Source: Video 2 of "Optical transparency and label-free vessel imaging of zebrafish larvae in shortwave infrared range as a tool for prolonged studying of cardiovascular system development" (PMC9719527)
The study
The authors film zebrafish larvae (wild-type AB strain, anaesthetised with tricaine) by transmitted bright-field microscopy, without dyes, in visible/near-infrared light (VISNIR, 400–1000 nm) and shortwave infrared (900–1700 nm). From small intensity changes between frames they compute vessel maps, heart rate and blood flow velocity.

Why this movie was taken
It appears to illustrate the velocity measurement; the paper does not describe it individually, and the larva's age is not certain. Left, top to bottom: raw VISNIR image, blood flow image (frame-to-frame variation) and vessel image (pixels whose variation relates to cardiac activity). A green box marks the analysed region; red marks belong to the artery, blue to the vein (the paper analyses aorta dorsalis and vena cardinalis). Right: straightened vessel strips (100 µm ruler), velocity in µm/s against time in s (artery red, vein blue), and arterial and venous vessel maps, apparently position along the vessel against time. Dashed lines mark the current time and values. The printed clock runs 0–2.1 s, 0.01 s per frame. Scale bars 100 µm.

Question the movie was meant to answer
How does blood move in the artery and the vein over time, and can its velocity be measured from unlabelled images?

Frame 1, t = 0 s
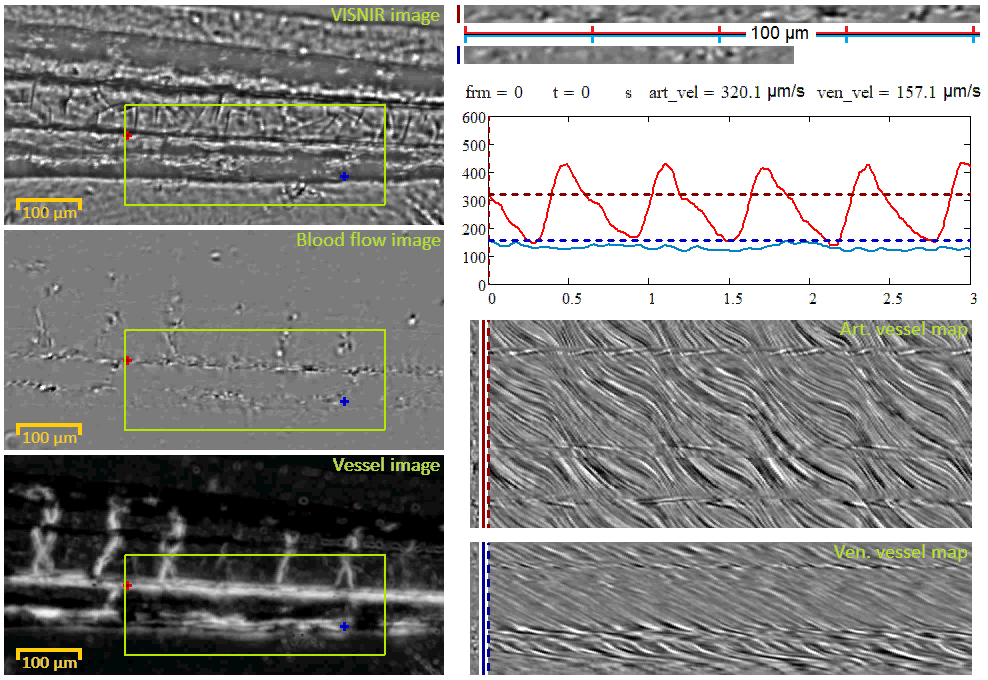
The larva's trunk circulation is a closed loop in which the heart, out of view, drives blood tailward through the dorsal aorta, and the cardinal vein below returns it. Intersegmental vessels climb from this axial pair between the muscle segments; the vessel image shows them above the bright aorta. Without dye, the moving blood cells, mostly nucleated erythrocytes, provide the contrast: their passage changes local light transmission, so they stand out in the flow image while static tissue cancels. The experiment asks how fast these cells travel in each vessel and how strongly the heartbeat shapes their motion.

At time zero the aortic blood is slowing after a beat, at 320 µm/s and heading for a trough near 150, while venous blood moves at 157 µm/s. The full trace, already plotted, shows arterial surges to about 430 µm/s every 0.62 s, roughly 97 beats per minute, perhaps slowed by tricaine. Cell tracks in the arterial map bend with each surge; venous tracks are nearly straight along most of the segment but wavy toward one end. Aortic flow never stops between beats, probably because the elastic outflow tract and arterial walls recoil and keep pushing blood. The vein's near-steady flow suggests that small-vessel resistance and vessel compliance damp the pulse before blood returns.

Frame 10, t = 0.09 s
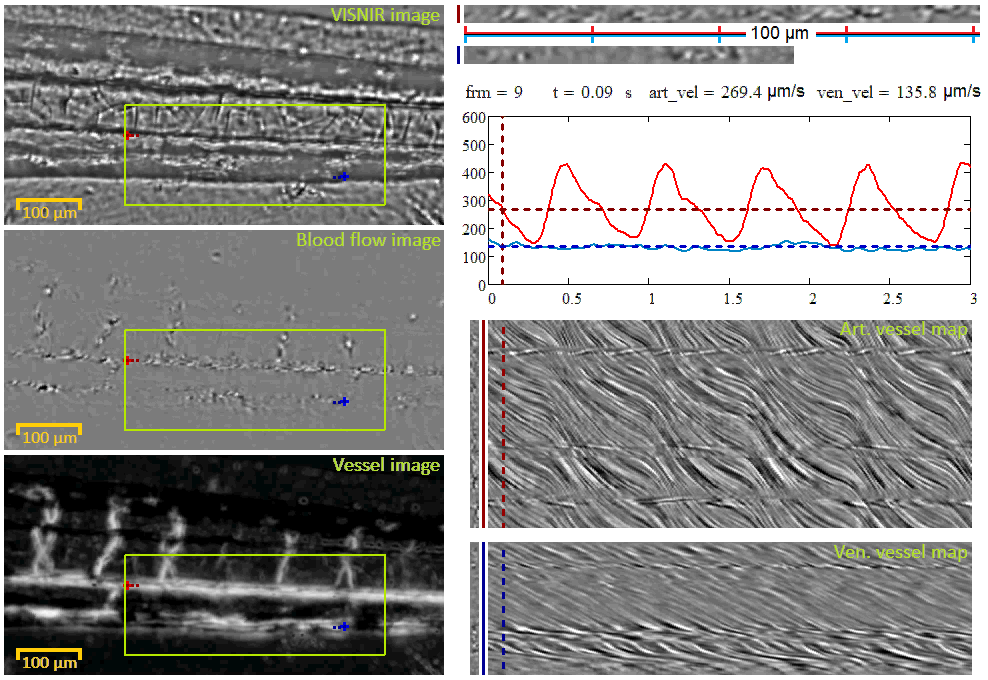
The heart is between ejections, so the aortic blood is coasting down: its cells slow steadily from 320 to 269 µm/s in 0.09 s, yet keep moving tailward. The fall eases from about 0.04 to 0.08 s, then steepens. Similar shoulders follow the later peaks, so this is probably part of each beat, perhaps the elastic outflow tract discharging stored blood after the ventricle stops ejecting. Valve closure could contribute, but the heart is not in view.

Venous blood moves the opposite way: its cells run against the aortic ones in the flow image, completing the loop toward the heart. It slows from 157 to 136 µm/s, but the venous trace has no comparable dip at every beat, so this may be slow drift or measurement error rather than a transmitted pulse. Toward the headward end of the mapped vein the tracks bend at the same positions throughout the map. That points to local differences in cell speed, or to the traced path crossing several strands, more than to flow that pulses in time.

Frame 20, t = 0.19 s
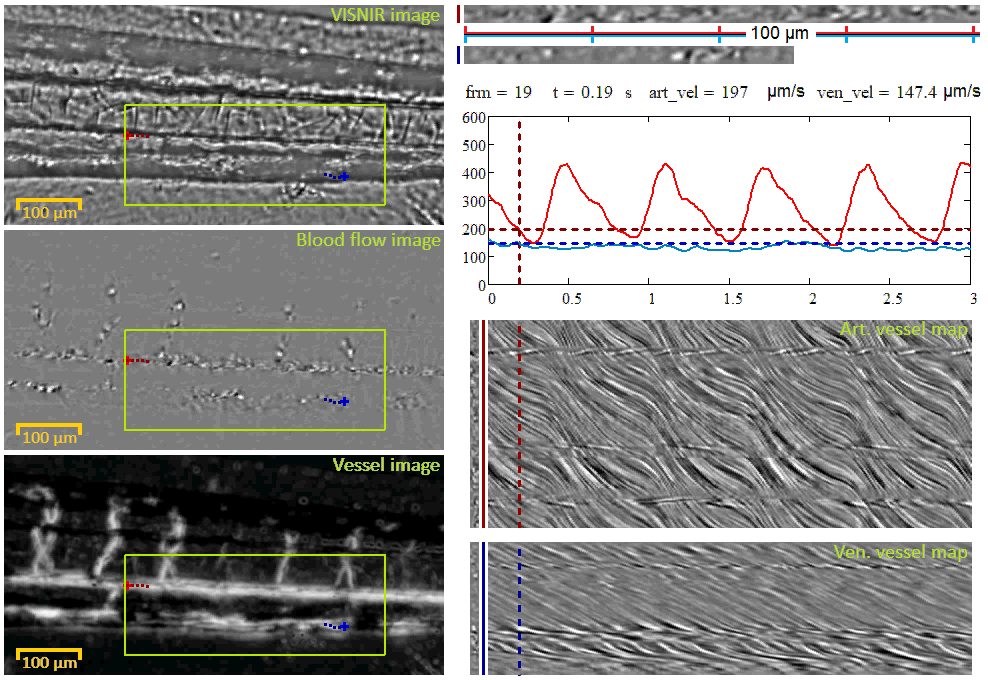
The aortic blood is nearing the end of its run-down between ejections, with cells still moving tailward as they slow from 269 to 197 µm/s. The slowing eases: about 49 µm/s is lost in the first 0.05 s but only 24 in the next 0.05 s. That shape fits a falling driving pressure, probably as the stretched outflow tract and arterial walls give back stored blood through the resistance of the small vessels, although pressure and wall movement are not measured. Cells also keep moving in the intersegmental vessels, climbing away from the aorta in some and descending in others, so both the feeding and the draining branches stay perfused late in the beat. In other larvae about half of these vessels are arterial and half venous (PMC6737902).

Venous blood briefly speeds up, from about 135 to 151 µm/s, then eases to 147 as aortic flow keeps falling. This rebound argues against my earlier suggestion of slow drift. A delayed, damped arterial pulse could produce it, but later beats show no clear matching rise, so local fluctuation or velocity error remains possible. The artery now runs only one-third faster than the vein, having been twice as fast at 0.09 s.

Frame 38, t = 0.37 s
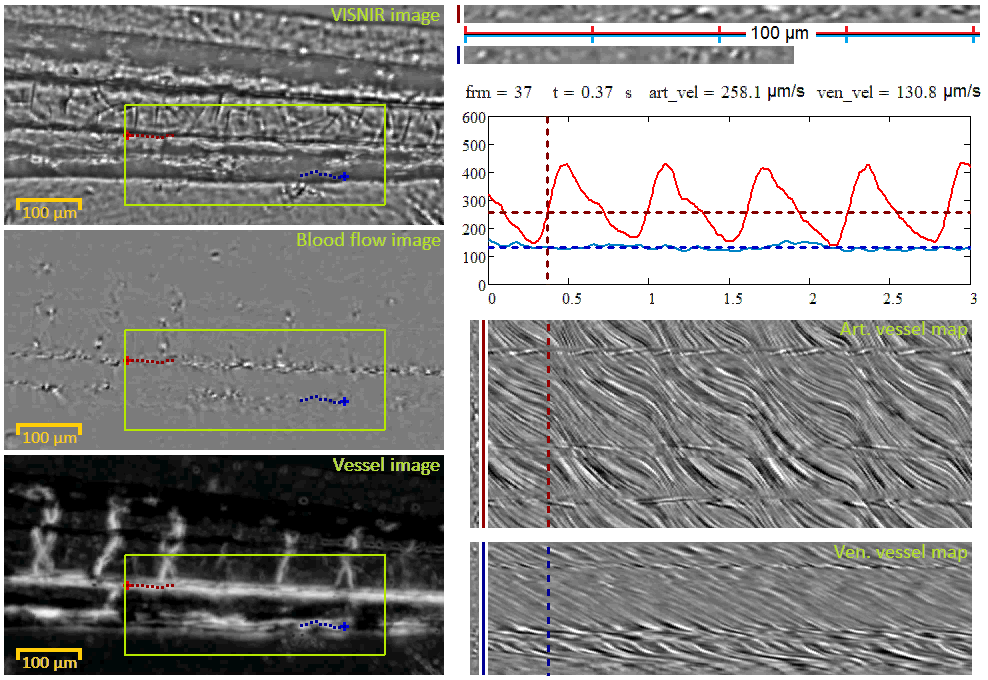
The next heartbeat reaches the trunk here, turning the aortic blood from run-down to surge. Arterial cells slow from 197 to a minimum of about 147 µm/s near 0.28 s, with the slowing easing again as it would if stored arterial pressure were nearly spent. They then accelerate gently to 157 µm/s at 0.31 s and sharply to 258 µm/s by 0.37 s, bending their tracks steeper in the arterial map. The ventricle, out of view, is probably ejecting. In vessels this narrow viscosity outweighs inertia, so cell speed should follow the driving pressure gradient almost instantly; the fast rise and slow fall then suggest brisk ejection followed by gradual discharge through the small vessels.

Venous blood eases from 147 to 130 µm/s, then stays within about 4 µm/s while aortic speed climbs by three-quarters. The surge therefore has not visibly reached the vein yet, supporting strong damping, though a delayed pulse remains possible. Even at the arterial minimum, aortic cells still outpace venous ones.

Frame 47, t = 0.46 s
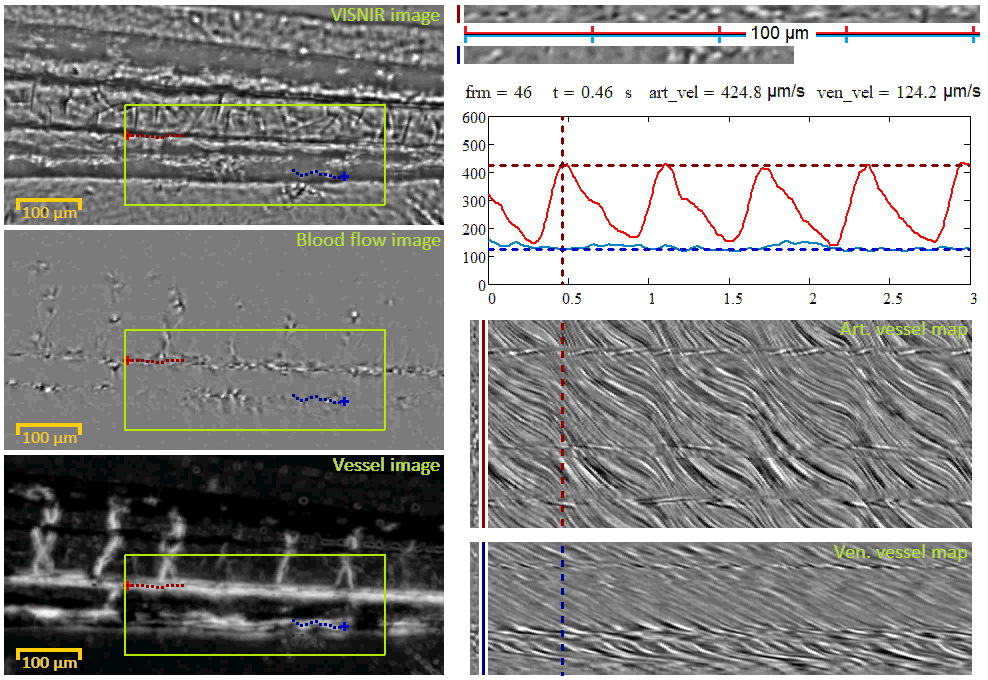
The heart's push on the aortic blood is nearing its maximum. Arterial cells speed up from 258 to 425 µm/s, just below the roughly 430 peak, and their tracks run at their steepest in the arterial map. The gain shrinks from about 28 to 3 µm/s per 0.01 s, so the driving pressure gradient is probably levelling off as ventricular ejection approaches its strongest point and the run-off into small vessels catches up. The climb from minimum to peak takes about 0.2 s, against about 0.4 s for the next fall.

Venous cells do not join the surge: they drift from 131 to 124 µm/s while aortic speed rises by 65%, making the artery 3.4 times faster. A faster artery does not by itself mean the tail is storing blood, because a vein with a larger total cross-section can return the same volume more slowly; storage depends on volume flow, which is not measured. The small venous slowing may be drift or velocity error; one beat cannot tie it to the heart.

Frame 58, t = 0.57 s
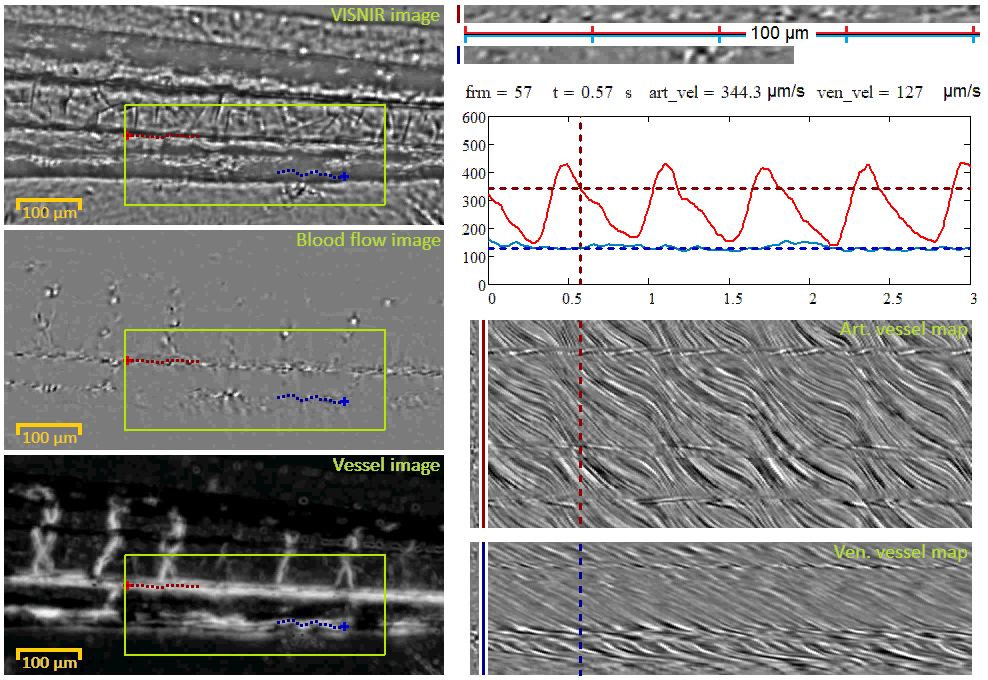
The heart's push on the aortic blood passes its maximum and weakens. Arterial cells peak near 428 µm/s at 0.48 s, still move at 422 at 0.50 s, then slow to 344 by 0.57 s, and their tracks begin to flatten in the arterial map. The fall sets in at about 12 µm/s per 0.01 s, less than half the fastest rate of the climb. Ventricular ejection is probably waning while the stretched outflow tract and arteries release stored blood and soften the drop, but the rounded peak cannot show when ejection ends.

Venous cells stay within 124–128 µm/s through the arterial peak, so no prompt pulse reaches them. Their partial recovery suggests the earlier dip was minor fluctuation.

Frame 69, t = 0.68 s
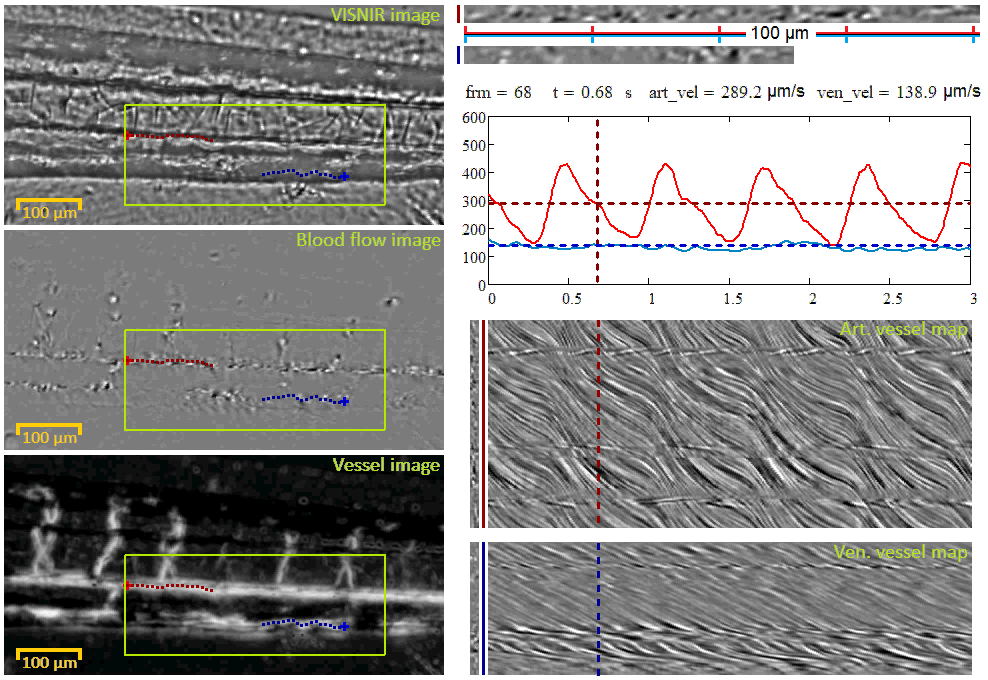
The aortic blood leaves its fast post-peak fall for a shoulder: arterial cells slow from 344 to 305 µm/s by 0.62 s, then lose only 16 more by 0.68 s. The previous beat eased at nearly the same phase, roughly one 0.62 s cycle earlier, which supports the shoulder being part of the heartbeat rather than noise, although its strength varies among later beats in the trace. The pressure gradient driving the cells is probably being held up for a moment as the elastic outflow tract empties after ejection wanes. Valve closure remains an alternative, since the heart is out of view.

Venous cells speed up from 127 to about 141 µm/s by 0.64–0.66 s, then ease to 139. This rise follows the arterial peak by about 0.17 s, so it could be a damped, delayed pulse. However, the earlier venous rise came later in its beat, and the full trace shows no consistent rise per beat, so local fluctuation or velocity error fits as well.

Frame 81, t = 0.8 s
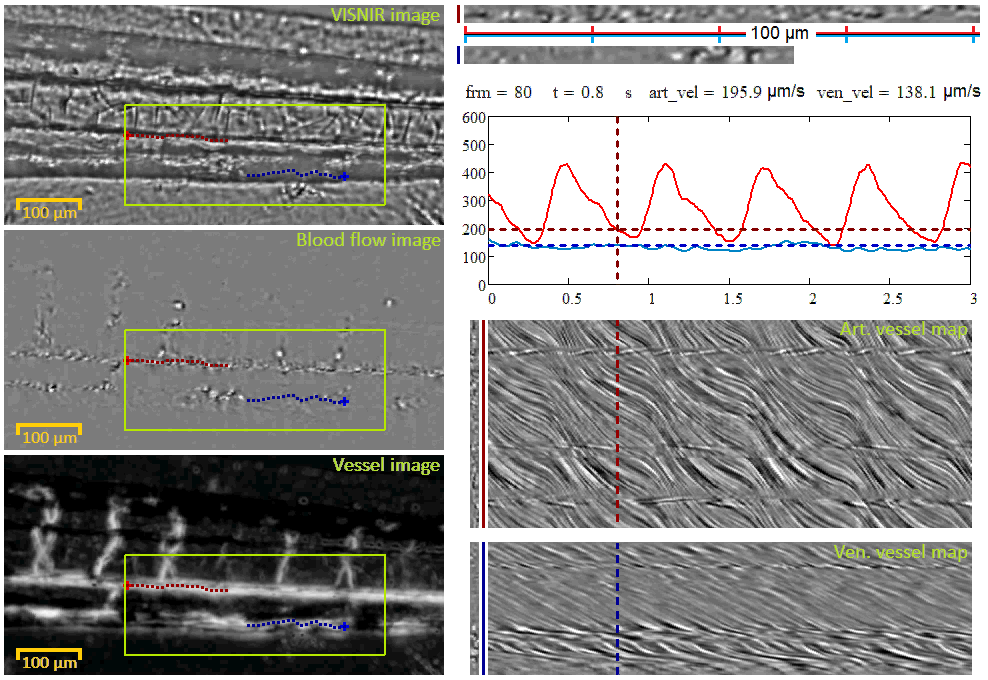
The aortic blood leaves the shoulder and runs down again, so whatever was holding up the driving pressure has faded. Arterial cells lose only 9 µm/s by 0.70 s, then drop from 280 to 213 µm/s by 0.76 s, and ease to 196 by 0.80 s as their tracks flatten in the arterial map. At the matching phase of the previous beat they moved at about 200 µm/s, so the run-down so far repeats well.

This sequence refines my earlier picture of gradual discharge: a single elastic reservoir emptying through a fixed resistance should slow ever more gently, not pause and then steepen. The bulbus arteriosus (the elastic outflow tract) probably sustains the shoulder until its recoil wanes, leaving the arterial walls to drive the slower tail; valve closure or a reflected pressure wave could also contribute.

Venous cells hold at 137–141 µm/s while arterial speed falls by a third. Their recent rise has therefore persisted rather than passing as a brief pulse, which weakens, but does not exclude, a delayed heartbeat.

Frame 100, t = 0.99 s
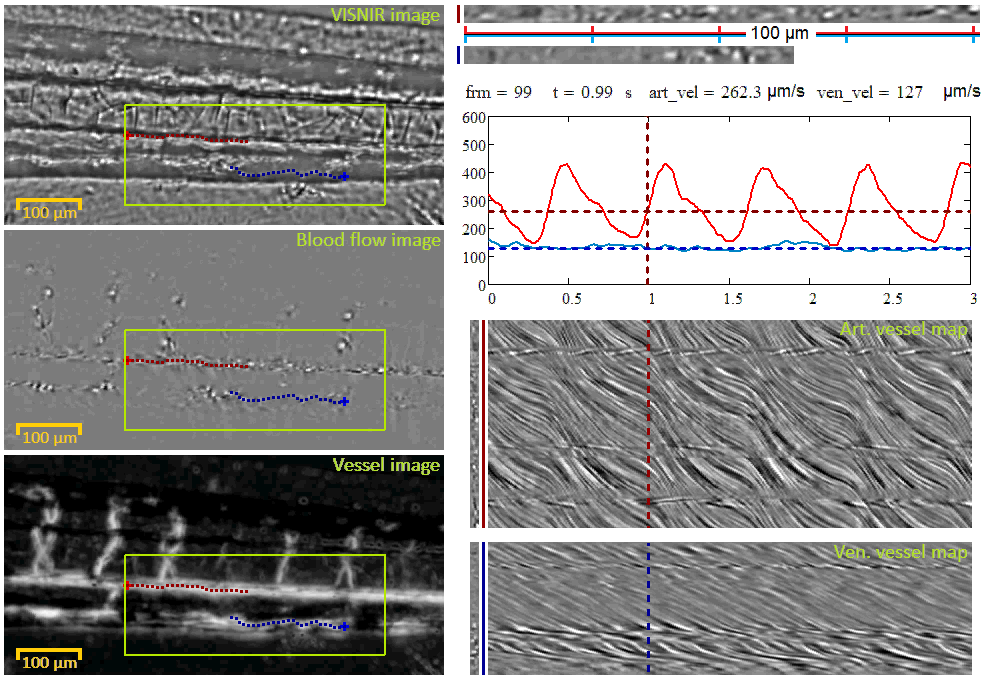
The heart reaches the end of one filling interval and its next beat drives the aortic blood again. Arterial cells slow from 196 to about 167 µm/s by 0.90 s, hardly change to 0.93 s, then speed up to 262 by 0.99 s, their tracks steepening in the arterial map. They moved at 258 µm/s at 0.37 s, exactly one 0.62 s cycle earlier, so the cardiac pacemaker is probably firing regularly.

The run-down varies more than the timing: this trough is about 20 µm/s higher than the last, after a similar peak and interval. Blood may have drained more slowly through the small vessels, keeping arterial pressure up, but velocity error could contribute.

Venous cells hold at 136–141 µm/s, then slow to 127 as the aorta accelerates. They also slowed slightly during the previous surge. Atrial contraction just before ejection could briefly oppose venous return, but the change lies within earlier fluctuations. The venous rise thus lasted about 0.3 s, so its persistence argues less against a damped pulse than I suggested.

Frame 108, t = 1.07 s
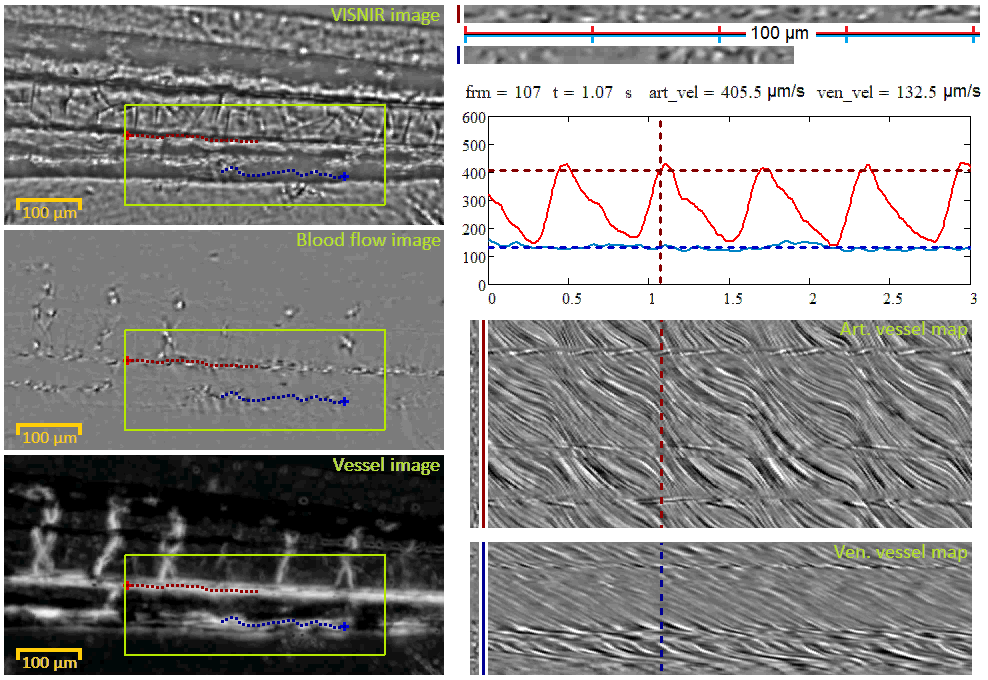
The heart's ejection carries the aortic blood almost to its second plotted peak. Arterial cells speed up from 262 to 406 µm/s, gaining most steeply, about 25 µm/s per 0.01 s, between 1.02 and 1.04 s, then only 6 in the last 0.01 s. The driving pressure gradient is therefore probably levelling off as ejection approaches its strongest point. The already plotted trace tops out near 430 µm/s around 1.10 s, one cycle after the last peak. Starting from a higher trough, this beat reaches a similar top speed, so the trough seems to vary more between beats than the peak does.

Venous cells slow slightly to 124 µm/s by 1.03 s, then recover to 132 while the aorta is still accelerating. In the previous surge they were still drifting down at this phase, so the venous change does not keep time with the heart. That weakens my suggestion of atrial contraction opposing return; local fluctuation or velocity error fits better.

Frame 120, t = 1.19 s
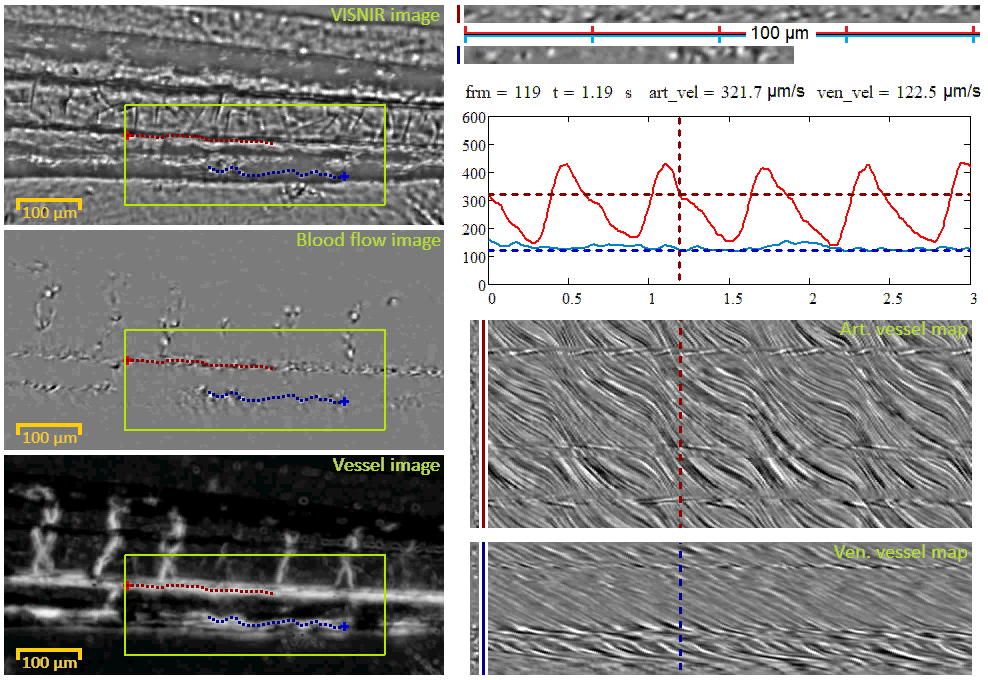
The heart's push passes its maximum and then collapses faster than in the last beat. Aortic cells peak at about 430 µm/s near 1.10 s, one 0.62 s cycle after the previous peak, and lose only about 6 µm/s per 0.01 s until 1.15 s. They then drop from 401 to 322 by 1.19 s, at up to 25 µm/s per 0.01 s, as steeply as they climbed. At the matching phase of the last beat they still moved at 344. Ventricular ejection probably ended more abruptly here, with recoil taking over only at the shoulder, which the plotted trace shows beginning next, near 300 µm/s. My earlier picture of stored blood softening the initial fall therefore does not hold for every beat.

Venous cells rise from 132 to 139 µm/s around the arterial peak, then slow to 122. In the last beat they sped up slightly during this same arterial fall, so a fixed delayed pulse now looks less likely than local fluctuation or velocity error.

